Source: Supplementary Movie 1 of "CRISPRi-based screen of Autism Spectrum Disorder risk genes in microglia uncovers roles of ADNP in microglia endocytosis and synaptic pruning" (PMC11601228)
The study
The authors grow human iPSC-derived microglia, alone or together with human iPSC-derived neurons, knock down autism risk genes in the microglia by CRISPRi, and measure by flow cytometry how much bead, synaptosome or live synaptic material the microglia take up.

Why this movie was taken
It is part of the basic description of the reporter used in the uptake assay, filmed in neurons. The neurons are made by inducible NGN2 and carry a lentiviral construct in which the presynaptic protein synaptophysin is fused to Gamillus, an acid-tolerant green fluorescent protein. Labelled neurons were plated sparsely among unlabelled ones, so that individual labelled cells can be followed; unlabelled neurons are not expected to show. The caption mentions no microglia, drug or gene knockdown. There is one panel, in greyscale, presumably the Gamillus signal (brighter means more reporter). 62 frames, 464 by 464 pixels; frame interval, total duration and scale are not stated.

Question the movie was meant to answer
Where in the neuron is the synaptophysin-Gamillus signal, and does its distribution change over time?

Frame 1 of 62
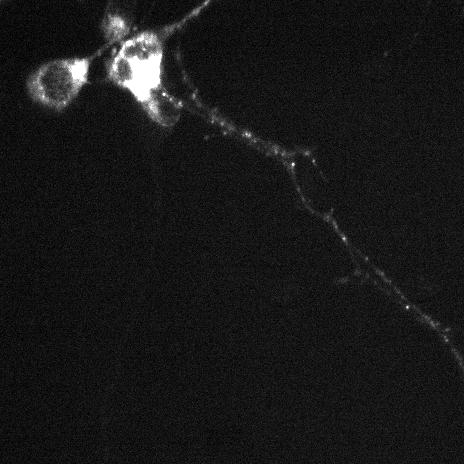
These human NGN2 neurons are making synaptophysin-Gamillus in their cell bodies and have already sent some of it out along their processes. Synaptophysin is a membrane protein of synaptic vesicles. From other work, neurons insert it into the ER, sort it through the Golgi and load it into vesicle precursors, which kinesins such as KIF1A carry along axonal microtubules to presynaptic sites; some material returns by dynein for reuse or degradation. Because Gamillus tolerates acid, the reporter should stay visible in acidic compartments, including lysosomes after a microglial cell has eaten it, so brightness here reports where the protein is rather than pH or vesicle release.

A small cluster of labelled somata holds most of the signal. It spares the round nuclei and is strongest in a mass to one side of the nucleus, probably the Golgi and nearby endosomes, though saturation hides its structure. Small puncta dot the surrounding cytoplasm. A long, thin, branched process, probably an axon or several running together, carries discrete puncta along a dim shaft, as expected for vesicle clusters or carriers. One frame cannot separate moving carriers from stationary presynaptic clusters, or tell which soma owns the process; the following frames test whether the puncta travel.

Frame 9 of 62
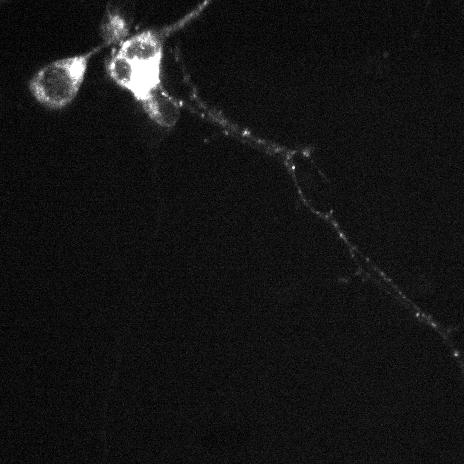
The distal axon is handling its synaptophysin cargo in two ways: most puncta hold their places while a few change position. The brightest distal punctum shifted a short way outward by about frame 5 and then stayed near its new position. Another bright one stood out farther along by frame 3 and has remained since. Closer to the somata, a fainter punctum beside the proximal shaft crept inward over the same frames, so traffic already runs both ways. Stop-and-go movement fits vesicle precursors carried by motors that pause or get captured, although puncta this similar could be mistaken for one another, and a carrier could have entered from beyond the field. The bright puncta at the proximal shaft and just past the branch point barely moved, so they are more likely parked cargo or clusters.

The isolated soma became slightly narrower and more pear-shaped toward its neurite. It lost a small corner facing its neighbour, together with a very faint strand between them, perhaps through cortical tension or a weakened contact. Its perinuclear reporter pool persists, as does the saturated one next door, so there is no visible large-scale export from the somata.

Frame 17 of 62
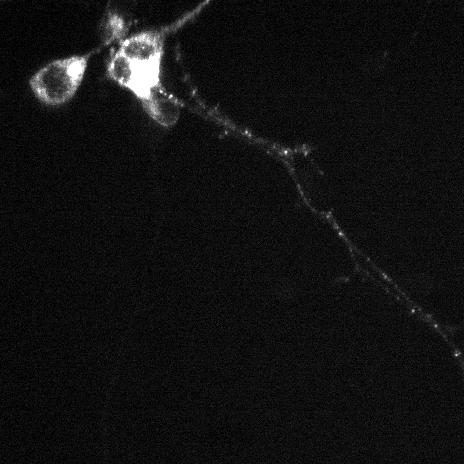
The axon is now moving synaptophysin cargo in both directions at once. The punctum just beyond the branch point travels back into the junction between frames 9 and 14, then stays there. During the same frames a punctum that had been parked farther along the distal branch sets off outward at about frame 12, rounds the bend and reaches the base of a short side spur by about frame 15. Opposite runs on one stretch of branch cannot come from the neurite sliding. Near the saturated soma, the outer of two bright puncta jumps inward after frame 10, leaving a tight row beside the cell. If the process is an axon, with microtubule plus ends facing outward, kinesin and dynein are the likely motors. Short bouts could also be actin-driven, as reported for recycling vesicles in hippocampal axons [PMC7578807].

The brightest cluster on the proximal shaft loses part of its signal at frames 16–17 as a second punctum separates from its outer side, so a cluster can give off cargo.

A labelled spot beside the proximal shaft draws closer to it, perhaps a retracting filopodium or side branch. The isolated soma's perinuclear pool stays about the same size.

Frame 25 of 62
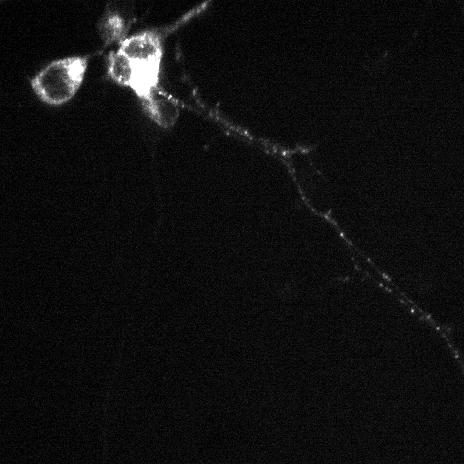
The axon sends out at least one fast synaptophysin carrier while most established clusters keep their place. A bright punctum lies just beyond the junction in frame 22, a similar one is at the bend in frame 23, and another is well along the distal shaft in frame 24. If these are one carrier, as their brightness and spacing suggest, it covers most of a soma's length per frame, far faster than anything seen earlier. That is how a processive kinesin-driven precursor would look; in other human NGN2 neurons, synaptophysin carriers moving outward are more numerous, faster and more processive than inward ones [PMC10959120]. By frame 25, puncta stand out on one of the parallel distal strands, perhaps fresh arrivals. The punctum released by the bright proximal cluster moves a short way outward by frame 19 and is then lost, leaving the cluster dimmer. The row beside the saturated soma and the junction punctum hold nearly still, consistent with capture or long pauses.

The labelled spot beside the proximal shaft now moves away from it, so retraction is not the whole story; it could be a mobile protrusion with reporter near its tip, but its stalk is too dim to confirm this.

The dim soma's reporter becomes more concentrated on the side facing its bright neighbour, through organelle repositioning or a focus change. The large somatic pools persist.

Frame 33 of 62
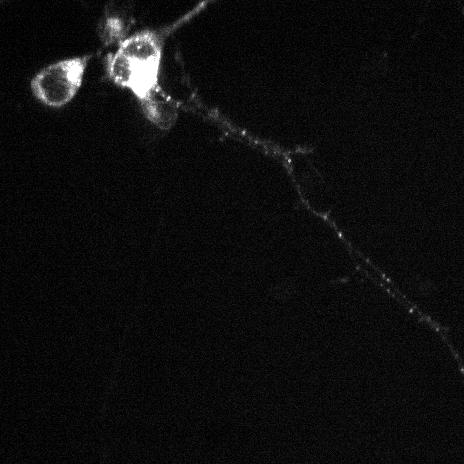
The axon keeps most synaptophysin clusters anchored while releasing a few for short runs in both directions. The clearest release is on the proximal shaft. The bright cluster there regains signal by about frame 27, then splits at frame 31 and drops by about a third as a compact punctum moves off along the shaft, still travelling outward at frame 33. Together with the earlier release from the same place, this suggests that the cluster gains and sheds cargo, although a few puncta stacked closer than the image can resolve would look the same.

The outermost bright punctum crept only slightly until frame 32, then jumped outward to the field edge by frame 33. The junction punctum began edging back toward the distal branch from about frame 26. Beside the saturated soma, the inner member of the tight row shifted toward the cell while its partner stayed, widening the gap. Departures after long pauses would fit motors engaging cargo freed from a local tether, probably kinesin outward and dynein inward.

The spot beside the proximal shaft reversed again, moving back toward and along the shaft, which fits a flexing or probing structure better than one-way retraction.

The isolated soma lost its far-side corner and became smoother, probably by local cortical remodelling. Large somatic pools persist despite this traffic.

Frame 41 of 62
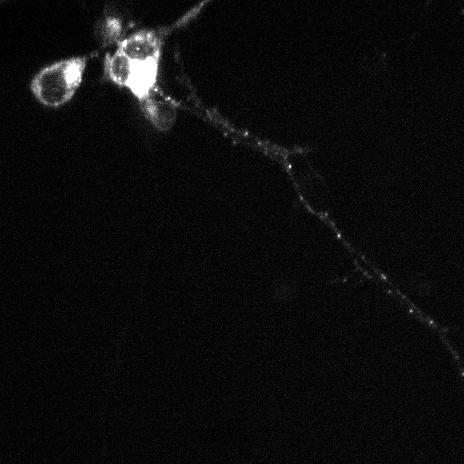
The axon continues to move synaptophysin cargo in short, separate steps, with neighbouring clusters behaving independently. The punctum shed by the proximal cluster travels outward until about frame 36 and then parks on the shaft, while the parent cluster stays put and does not recover its lost signal. The junction punctum sits still until frame 37, steps a short way onto the distal branch at frame 38, then parks again. A fainter punctum stands out farther along that branch from about frame 38 and holds its place. Farther out, one bright punctum creeps toward the cell bodies while its inner neighbour holds still. Opposite behaviour so close together argues against the whole neurite sliding, and fits local motor engagement and tethering.

A broader swelling enters the process on the cell group's far side and moves inward along it between about frames 34 and 41. It is much wider than the puncta, so it may be a travelling varicosity or a mass of organelles rather than a single carrier.

Beside the saturated soma, the two main puncta remain anchored while fainter ones rearrange around them. In that cell group, reporter-bearing membranes outline one nucleus more completely, probably through nuclear or organelle repositioning, or a focus change. The isolated soma keeps its shape, and the large perinuclear pools persist.

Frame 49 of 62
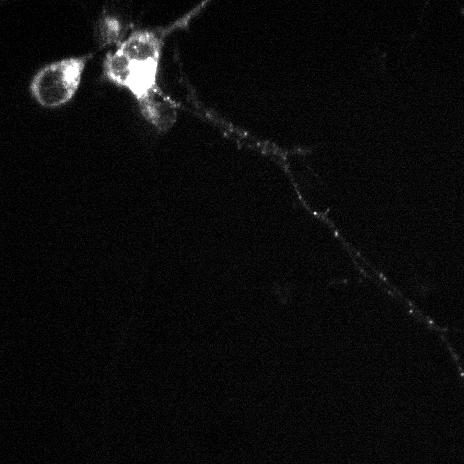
The axon has released its long-parked junction cargo into a sustained outward run. The bright punctum moves a little farther onto the distal branch in most frames to about frame 45, goes faster through frame 48, then slows at the bend, beside a short side spur. Because it can be followed almost frame by frame, this is the clearest case of directed synaptophysin transport so far, though even at its fastest it covers only about a fifth of the distance per frame of the brief carrier at frames 22–24. It passes a fainter punctum that stays put, and the next bright ones farther out hold still apart from a small drift shared with the cell bodies, so the whole neurite is not sliding. Probably kinesin pulled against residual tethers or opposing dynein, or the cargo was larger than a single precursor. Slowing at the bend could reflect a microtubule end, where precursors pause in worm axons [PMC7873188], or a capture site.

The swelling in the process on the cell group's far side keeps moving toward the group, slowing and narrowing into a wedge with a small lateral bulge by frame 49. Its inward travel fits a moving varicosity, with dynein-borne organelles as one possible content. One nucleus in the group looks rounder by frame 49, through rotation or membranes shifting around it. The somatic pools persist.

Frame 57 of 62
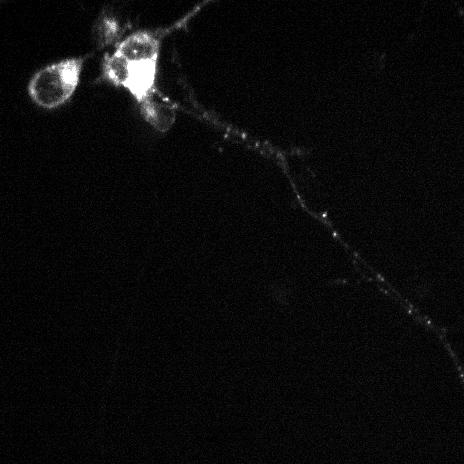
The axon takes its released cargo around the bend and parks it again. The bright punctum waits at the bend until about frame 52, advances at frame 53 and again at frame 56, then stops near the base of the short side spur, which no longer stands out. An earlier outward carrier also reached this place, so it may be a preferred pause site. In cultured cortical axons, synaptic vesicle protein carriers pause repeatedly at particular sites, which are favoured places for synapse formation [PMC3103415]; whether this is one of them cannot be told here. The next distal puncta move only slightly toward the somata, by about as much as the cell bodies themselves drift.

The labelled spot beside the proximal shaft emerges again by frame 53 and moves steadily away, as a probing protrusion might. The cell group also shows a short, faint process facing the isolated soma from about frame 54, probably a new filopodium-like extension. The swelling in the far-side process has stopped travelling and condensed into a compact bright spot where a tiny spur leaves the shaft, so its contents have gathered there rather than passed on. The large perinuclear reporter pools persist without a clear change.

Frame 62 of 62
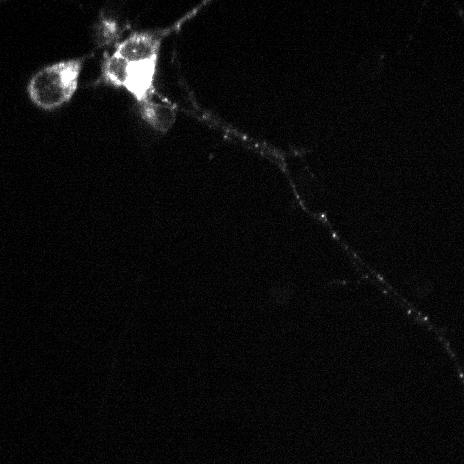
The axon keeps its newly delivered cargo parked: the bright punctum by the side spur and the next one outward hold their places, so the stop at frame 56 was at least a lasting pause. Farther out, a bright punctum creeps toward the somata in small steps while its inner neighbour stays put, narrowing the gap. That is more than shared drift and fits dynein pulling against tethers, though the motor is a guess.

The spot beside the proximal shaft keeps moving away until about frame 61, reaching its greatest distance from the shaft, as if its presumed protrusion were still extending. The cell group's short process facing the isolated soma lengthens into a thin strand by frame 62; contact is unresolved. The condensed spot in the far-side process stays in place, and the isolated soma's perinuclear pool shows no clear change.

Across the movie, synaptophysin-Gamillus stays concentrated around nuclei, while the axon holds mostly stationary clusters and moves only a few carriers, in both directions, with one cluster on the proximal shaft visibly giving off cargo twice. Without a synaptic marker, those clusters cannot be called presynaptic sites.

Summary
These human neurons make synaptophysin-Gamillus in the soma and send a small share along their neurites. From other work, synaptophysin passes through the ER and Golgi, leaves in vesicle precursors carried outward by kinesin, and partly returns by dynein. From frame 1 to 62, dense pools persist beside the nuclei, probably Golgi and endosomes, while a thin, branched, axon-like process carries discrete puncta. Most puncta stay put or make short steps. The clearest carrier moved back into the branch junction by frame 14, paused, and edged onto the distal branch from about frame 26. It ran outward through frame 48, waited at a bend, advanced at frames 53 and 56, then parked by a side spur through frame 62. While it first moved inward, another punctum ran outward along the same branch to that spur (frames 12–15). A much faster carrier probably crossed the branch in frames 22–24. A bright cluster on the proximal shaft gave off a punctum at frame 17, regained signal by about frame 27, and gave off another at frame 31 that parked farther along. Neighbours behaved independently, so local motors and tethers probably set each one's position. The isolated soma became rounder and modestly smaller in outline, partly perhaps through focus. Frame interval is unknown, so speeds cannot be given.

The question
Synaptophysin-Gamillus is concentrated in the somata, outside the nuclei, and extends into neurites as puncta along a dim shaft; frame 1 already shows this and frame 62 still does. The overall distribution is stable, with no visible bulk export from the somata. The shaft dims by roughly a fifth to a third, probably through bleaching, so slow redistribution could be hidden. Locally the pattern changes, because a few puncta move in both directions; frames 9–15, 31–36 and 41–56 give the best evidence, and frames 57–62 show the moved punctum holding its new place. The movie therefore answers clearly where the reporter is at cell scale and that some puncta move. It only partly answers what the puncta are: without axonal, synaptic or organelle markers, presynaptic sites, paused carriers and degradative compartments look alike. Fast carriers cross the branch in a few frames, so their number is probably underestimated. Saturation hides changes within the brightest somatic pool.

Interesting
First, cargo paused at the branch junction and the bend, and two outward carriers ended their runs beside the same spur. Such places may be capture points, as pause sites in other axons are favoured for synapse formation [PMC3103415], or microtubule ends, where precursors pause in worm axons [PMC7873188]. The pauses are well supported, the cause is not. Faster imaging with kymographs, EB3 comets and an actin label, plus KIF1A or dynein inhibition, would test it; actin can also drive short vesicle bouts [PMC7578807].

Second, one proximal cluster lost about a third of its signal each time a punctum left it, and regained most of it in between. It may be a reservoir that exchanges cargo. I am confident in the two departures, less so in the refilling. Photobleaching or photoconverting the cluster, with an active-zone marker, would test it.

Third, a broad swelling moved inward along the process on the cell group's far side from about frame 34, then condensed into a bright spot. It could be a travelling varicosity carrying organelles; membrane, lysosome and mitochondrial labels would decide.

Fourth, a labelled spot beside the proximal shaft approached and withdrew repeatedly, and was farthest away at the end. It could be reporter in a probing filopodium, or a loose neuronal fragment, which would matter for an uptake assay. I am confident it moves but unsure whether it is attached; a membrane marker would decide. Similarly, a faint strand between the isolated soma and the group was lost by frame 9, and the group extended another back from about frame 54. This may be contact lost and re-explored, with low to moderate confidence.

